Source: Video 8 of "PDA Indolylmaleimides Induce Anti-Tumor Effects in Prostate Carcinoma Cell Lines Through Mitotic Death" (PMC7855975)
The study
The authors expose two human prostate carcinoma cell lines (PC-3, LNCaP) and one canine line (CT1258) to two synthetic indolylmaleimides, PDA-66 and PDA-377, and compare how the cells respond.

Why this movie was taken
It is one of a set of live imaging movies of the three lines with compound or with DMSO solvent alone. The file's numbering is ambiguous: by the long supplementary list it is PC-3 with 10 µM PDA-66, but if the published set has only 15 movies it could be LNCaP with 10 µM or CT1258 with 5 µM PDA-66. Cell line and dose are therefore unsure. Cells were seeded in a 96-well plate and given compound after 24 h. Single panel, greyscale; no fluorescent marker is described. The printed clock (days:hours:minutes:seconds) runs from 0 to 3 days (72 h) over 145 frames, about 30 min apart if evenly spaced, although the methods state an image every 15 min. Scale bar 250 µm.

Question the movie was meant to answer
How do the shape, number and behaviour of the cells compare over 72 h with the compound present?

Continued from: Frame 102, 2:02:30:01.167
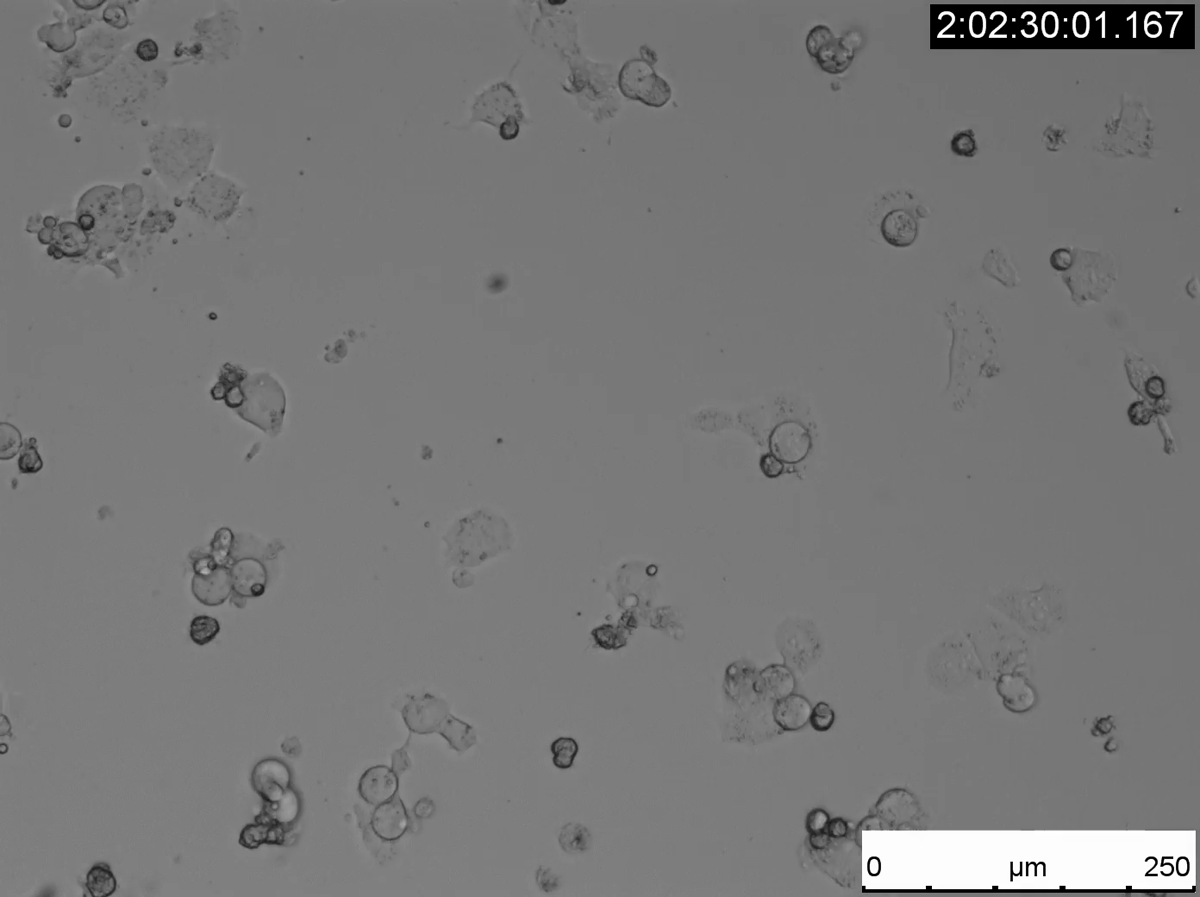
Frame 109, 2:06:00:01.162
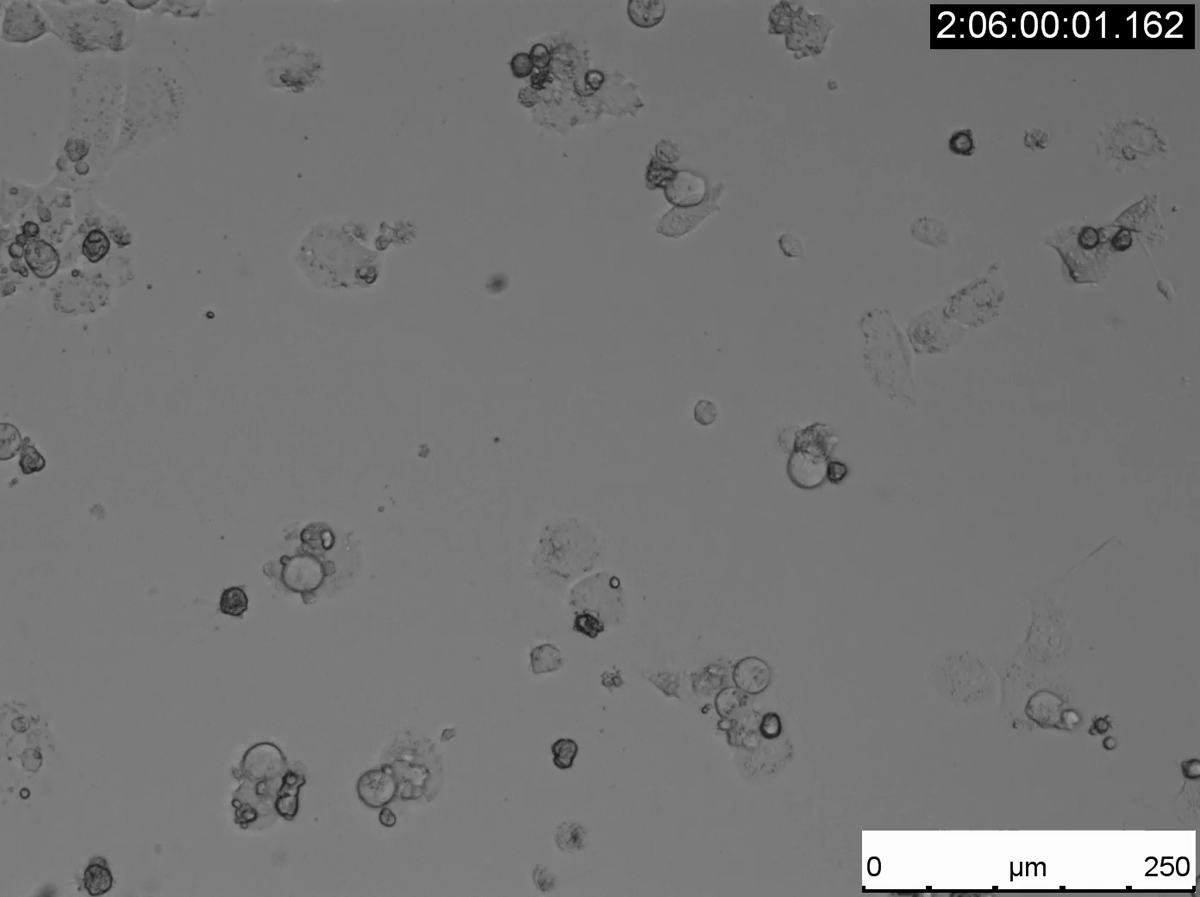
Survivors keep cycling between round and spread, and two of them flatten only after many hours as spheres. The upper-right sphere, round since about 40.5 h, stays so to 53 h and is a flat granular cell by 54 h, with another flat cell already close by. The lower-central sphere, round since about 45.5 h, also flattens by 54 h. Round phases of about 8 and 12 h ending without clear daughters suit prolonged mitotic arrest and slippage, though nuclei are unseen. A flat neighbour of the second cell rounds between 52.5 and 53 h.

In the lower left, one cell loses its thin tether, rounds at 51.5 h and parts from a small flat body that crawls off alone. This could be a very unequal division, as a faulty spindle or furrow might give, but a cytoplasmic fragment or a separate small cell fits too; its nucleus is unseen.

The corpse-carrying cell shifts over 100 µm, briefly rounding before spreading again with remnants still attached, so motility remains strong. Cell number still shows no clear rise.

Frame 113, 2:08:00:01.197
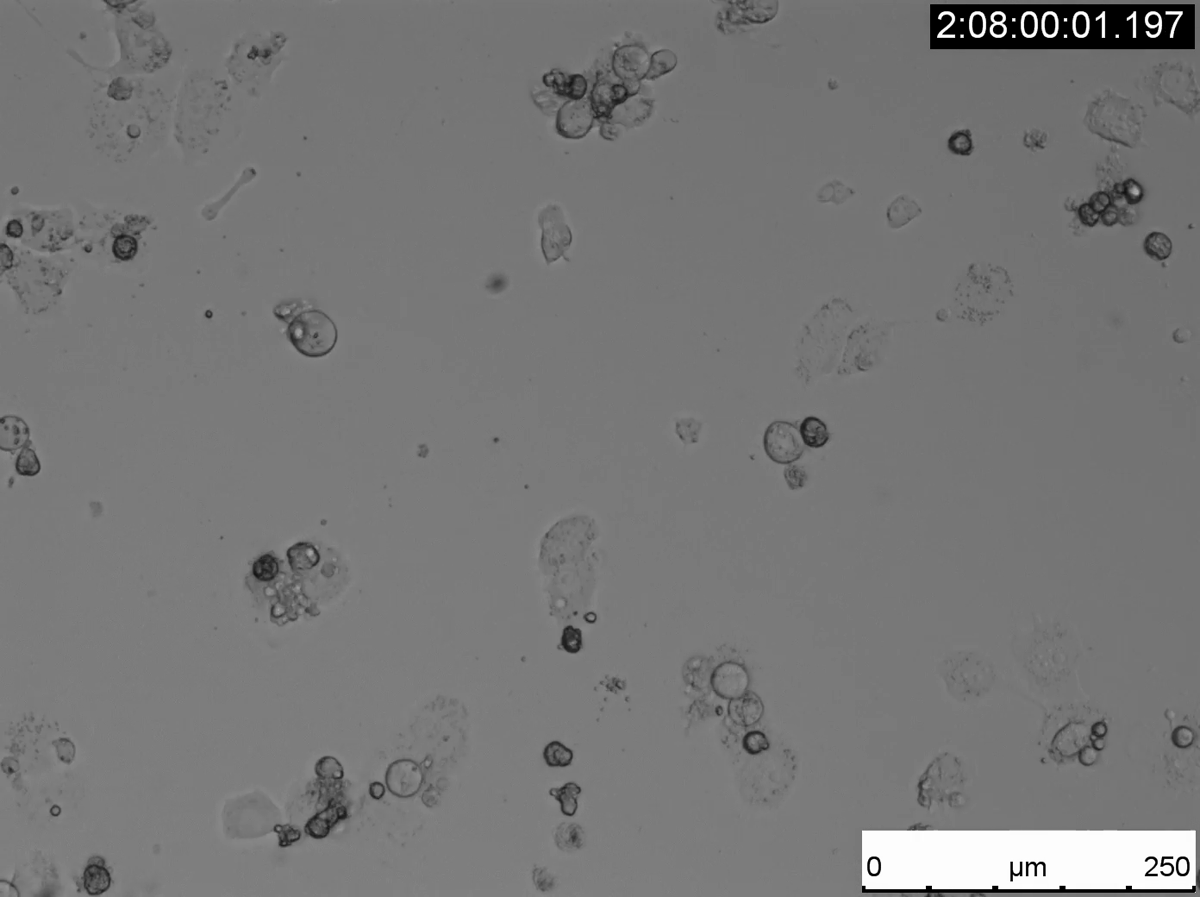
Rounding and blebbing can both happen in about half an hour, so these cells switch state quickly. The corpse-bearing flat cell left of centre stays spread to 55.5 h, then by 56 h is a smooth sphere about 34 µm across, its remnant still attached and no flat cell left beneath it. Sudden cortical contraction with adhesion release would do this, whether or not it is mitotic entry.

In the left-hand group, a pale sphere stays smooth to 55.5 h and is replaced by a cluster of small bubbles by 56 h. This could be apoptotic blebbing, but two spheres blebbed in the same way at 24.5 h and then spread, so it may equally mark the end of a round phase. Below it, another large sphere gives way by 55 h to a smaller one with bubbles, while a faint, nearly granule-free body about 40 µm wide spreads alongside. Its size suits a whole cell re-spreading and leaving blebs behind.

Contact and crawling persist: two central flat cells press together into one column, and the upper sphere-bearing group migrates into its neighbouring cluster. No clear division appears.

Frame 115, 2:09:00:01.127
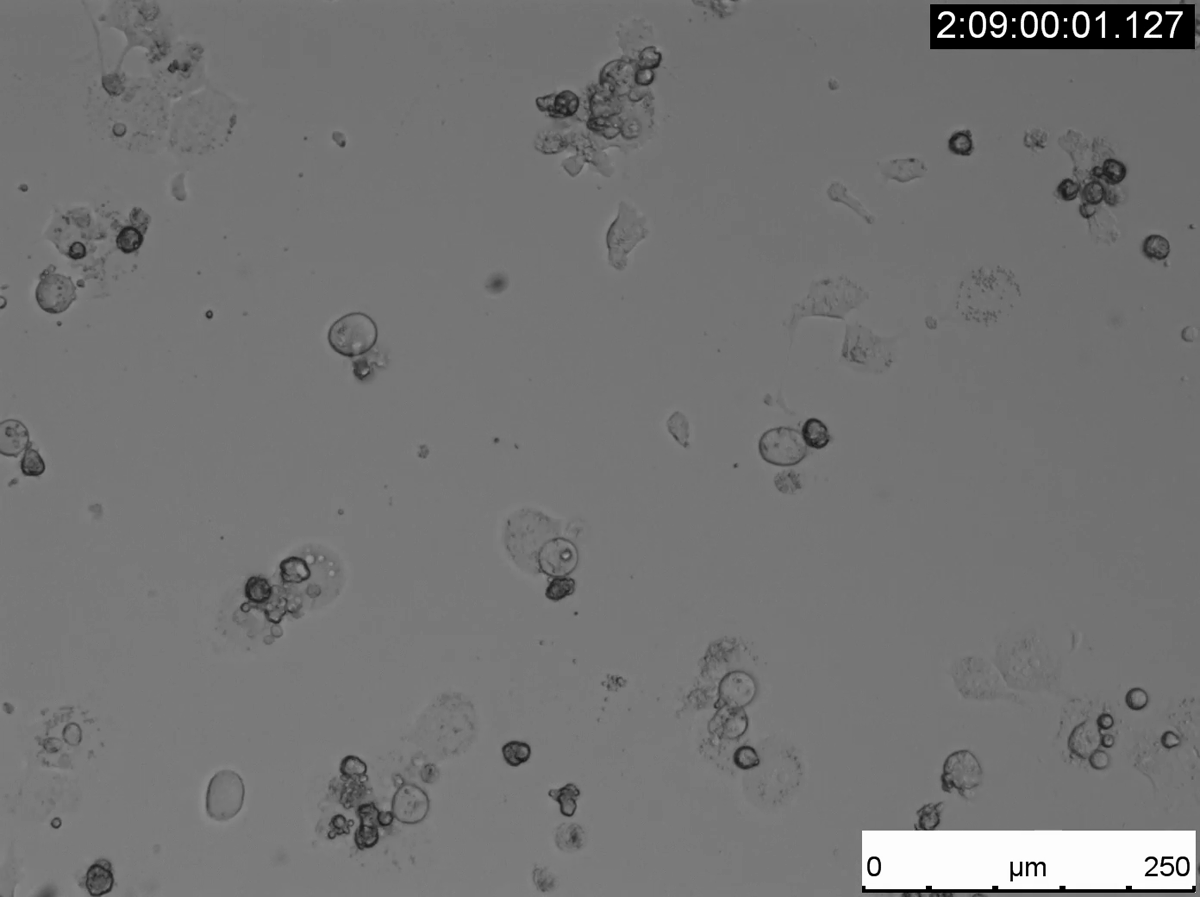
The cells are now rounding, re-spreading and pulling apart within the same hour. At the lower left, the pale body almost free of granules draws into a teardrop tethered to the blebbed group at 56.5 h, and by 57 h is a separate smooth oval of about 30 by 40 µm. That is the size of a whole cell, so a re-spread cell breaking away is at least as likely as a shed cytoplasmic fragment; no nuclear marker can decide. Several much smaller bodies that still crawl or change shape are better candidates for fragments; in other systems, cell pieces without nuclei can crawl on their own actin.

The central column proves to be two cells: by 56.5 h its lower one is a smooth sphere that keeps the corpse and a bright inclusion it carried while flat, beside the still-flat upper cell. A whole cell has therefore rounded, rather than a bleb forming. In the left-hand group a thin granular sheet spreads beside the bubbles by 57 h, so the cell that blebbed at 56 h may have survived. A left-hand flat cell contracts more gradually, becoming spherical by 57 h. In the upper group, smooth spheres give way to crumpled and flatter forms. No clear division appears.

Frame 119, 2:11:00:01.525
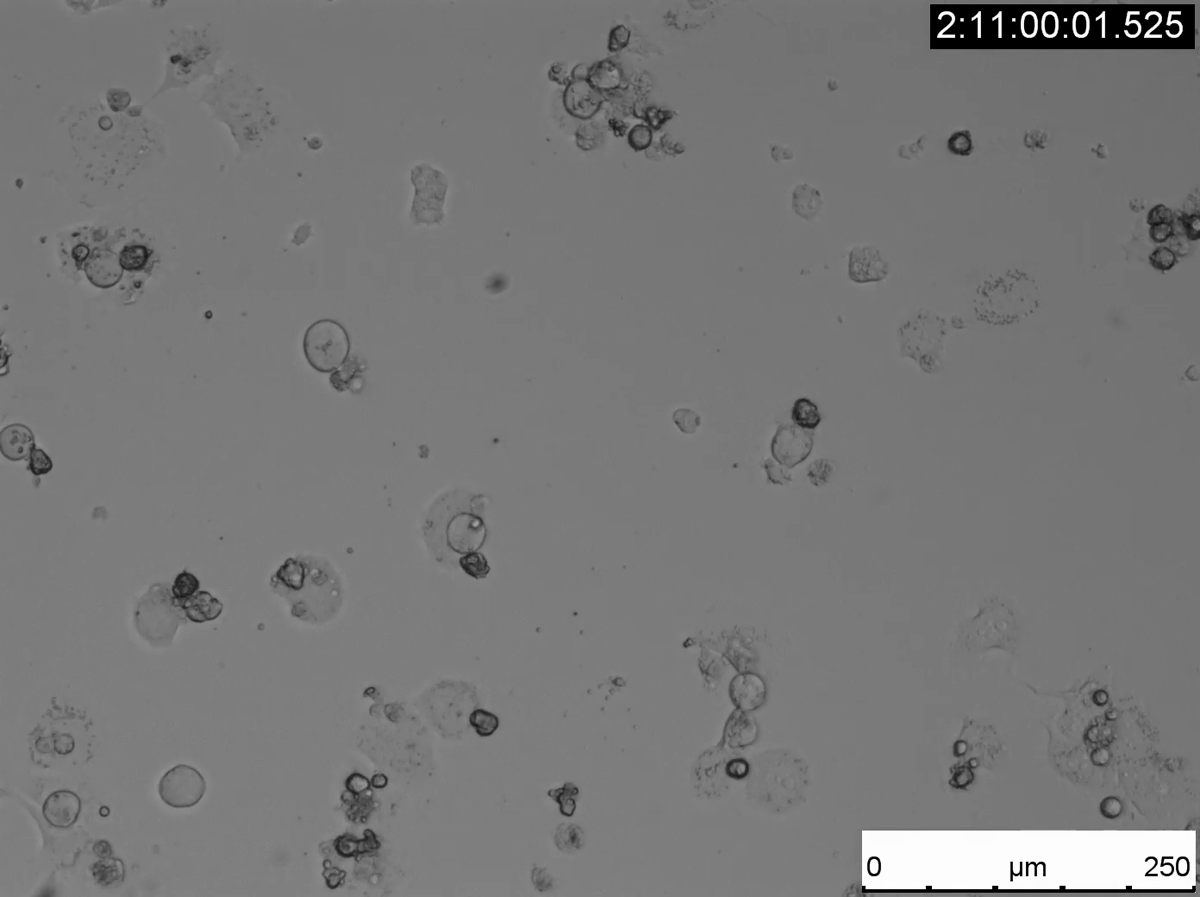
Re-spreading and crawling dominate these two hours. The lower-central sphere is intact at 57.5 h, sinks into a flat outline by 58.5 h and is a thin granular sheet at 59 h, without visible daughters. The central sphere now overlaps its flat neighbour while both move about 70 µm with their corpse; since the two were separate cells before, it is most simply a rounded partner riding on a spread one.

The left-centre pair parts by 58 h, each cell taking remnants. One of the two is the sheet that spread out beside the bubbles after 56 h, so that blebbing was probably survived, with a clump of blebs left stuck to it. Near the bottom, a flat cell gains a loose corpse by 59 h, which shifts toward it, again suggesting sticking and pulling. A small pale body apparently crawls about 150 µm, briefly spindle-shaped before turning blunt, so polarity forms but does not last. The clear oval becomes angular then round, perhaps through cortical contraction.

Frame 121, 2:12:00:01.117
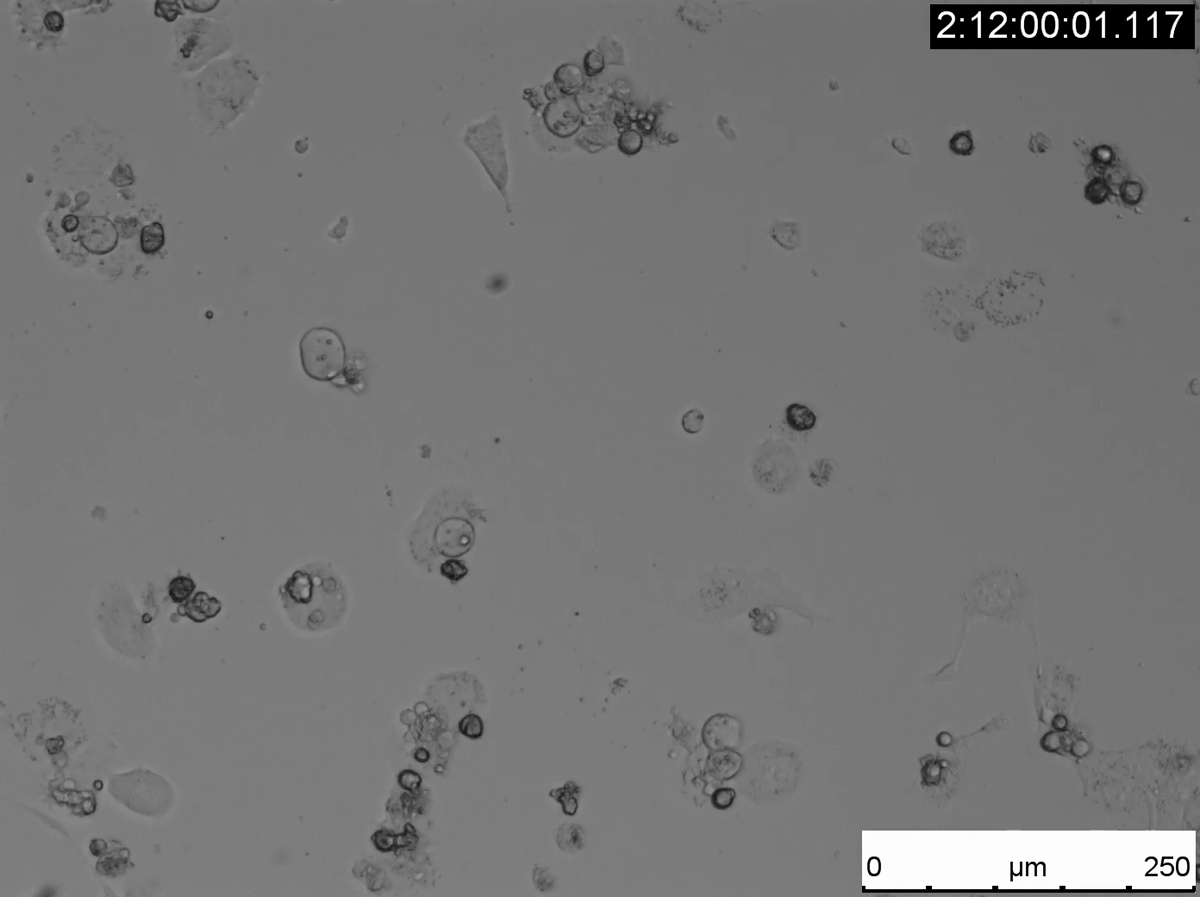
The cells and pale bodies are re-attaching and, briefly, polarising. The corpse-bearing sphere right of centre, apparently round since about 48 h, flattens by 59.5 h and is a single faint granular disc by 60 h, parted from its corpse. About eleven hours round and no visible daughters again suit slippage. In the upper centre, a blunt cell becomes a tailed wedge and crawls about 50 µm, so front-rear organisation is still possible. At lower right, another body draws out two long, thin arms as it shifts away from them, probably because its rear adhesions release poorly, though active process extension could look similar.

The clear oval at lower left turns angular, then spreads smooth and still without granules, so it can adhere and, with its whole-cell size, is probably a cell rather than a fragment. Its spherical neighbour survives to 59.5 h and is replaced by bubbles by 60 h, which may be apoptosis or the blebbing that precedes re-spreading. Specks shift inside the large left-centre sphere; because a whole flat cell rounded to form it at 56 h, they are more likely granules moving in a rounded cell than the contents of a blister.

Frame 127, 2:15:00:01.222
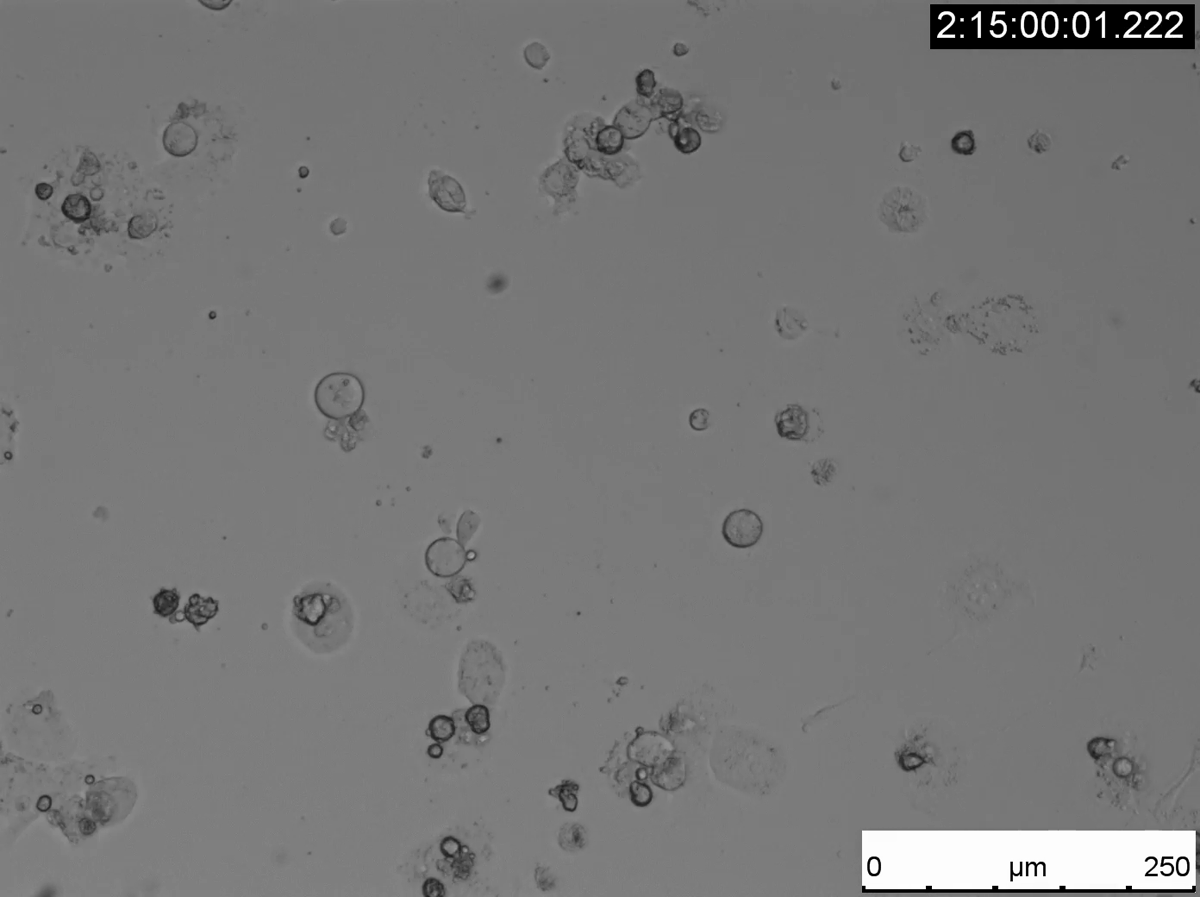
Rounding here is sometimes too quickly repeated to be explained by mitosis alone. The faint disc right of centre, flat only since about 59.5 h after a long round phase, turns angular at 60.5 h and is a smooth sphere by 61.5 h, still round at 63 h. A cell that had just left mitosis would hardly re-enter it within two hours, so unstable adhesion and cortical contraction fit this one better. Loss of microtubules could drive that too: microtubule-depolymerising agents raise Rho-dependent contractility and blebbing in endothelial cells (PMC7339229).

Blebbing is reversible in places: a cluster of bubbles beside the lower flat cell is replaced by a compact, dark-rimmed sphere by 61 h, probably by retracting its blebs, and bubbles at the lower left give way to a smooth oval by 61.5 h. The central sphere slips off its flat neighbour, which lies apart by 62 to 63 h, as expected of two separate cells. The tailed wedge above loses its tail by 61 h, so polarity again fails to last. Meanwhile, an upper-right trio of spheres leaves the field, a loss by movement rather than death.

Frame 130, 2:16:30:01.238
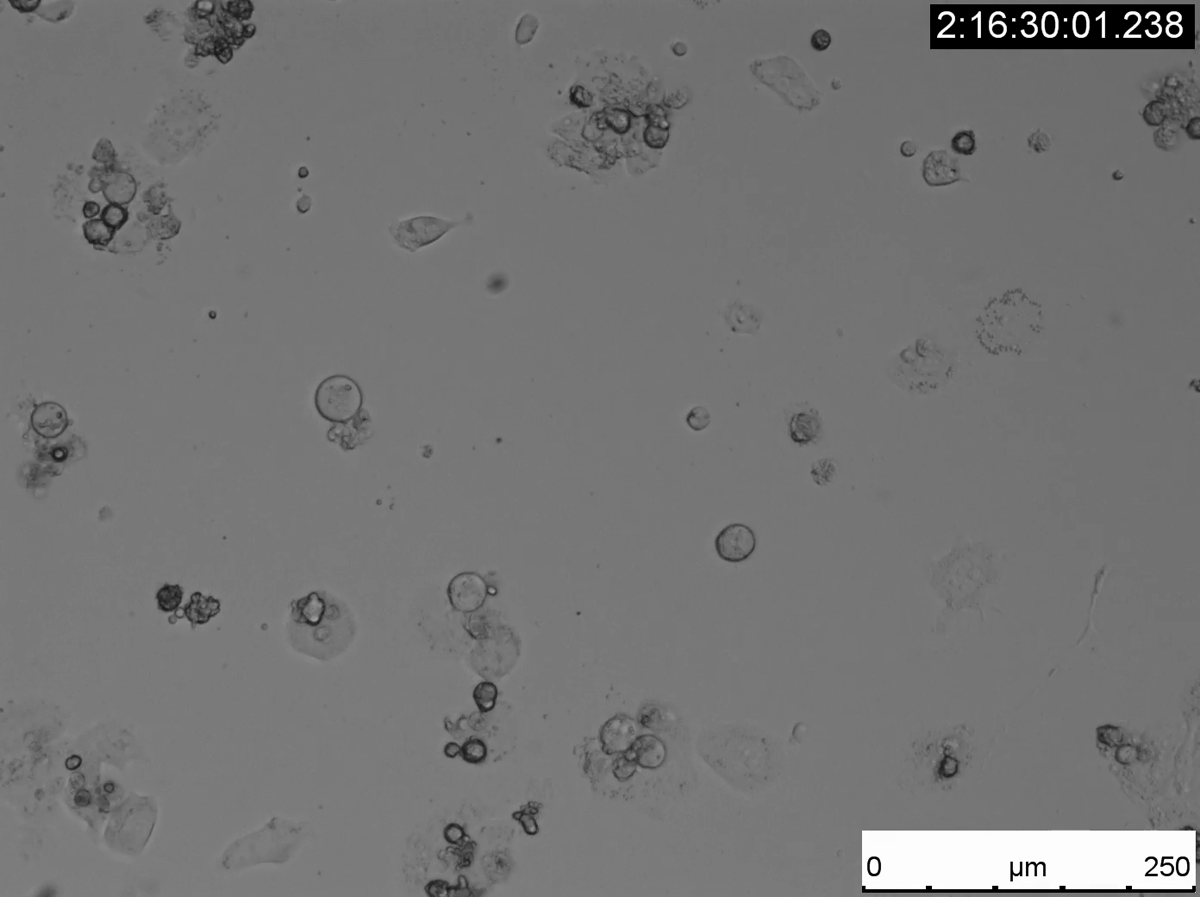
The surviving cells are polarising and crawling again, so earlier losses of polarity were reversible. The upper-centre cell rounds up with a thin process at 63.5 h, then tapers into a tailed wedge by 64.5 h, and a granular disc in the upper right apparently shifts about 40 µm in the last half hour and gains a tail. Actin protrusion and rear retraction therefore still work, with front-rear organisation unstable rather than abolished.

Contacts turn over quickly. A pair of granular cells on the right parts by 64 h, while an upper-left sphere leaves its flat cell and joins the group below, which favours a separate body pulled by contacts over a vacuole. The upper-centre cluster spreads around dark remnants. The sphere right of centre remains round, now for at least three hours.

Cell-bearing groups enter from the left and top edges, and a flat cell from below. These gains reflect movement, not proliferation; I see no clear division.

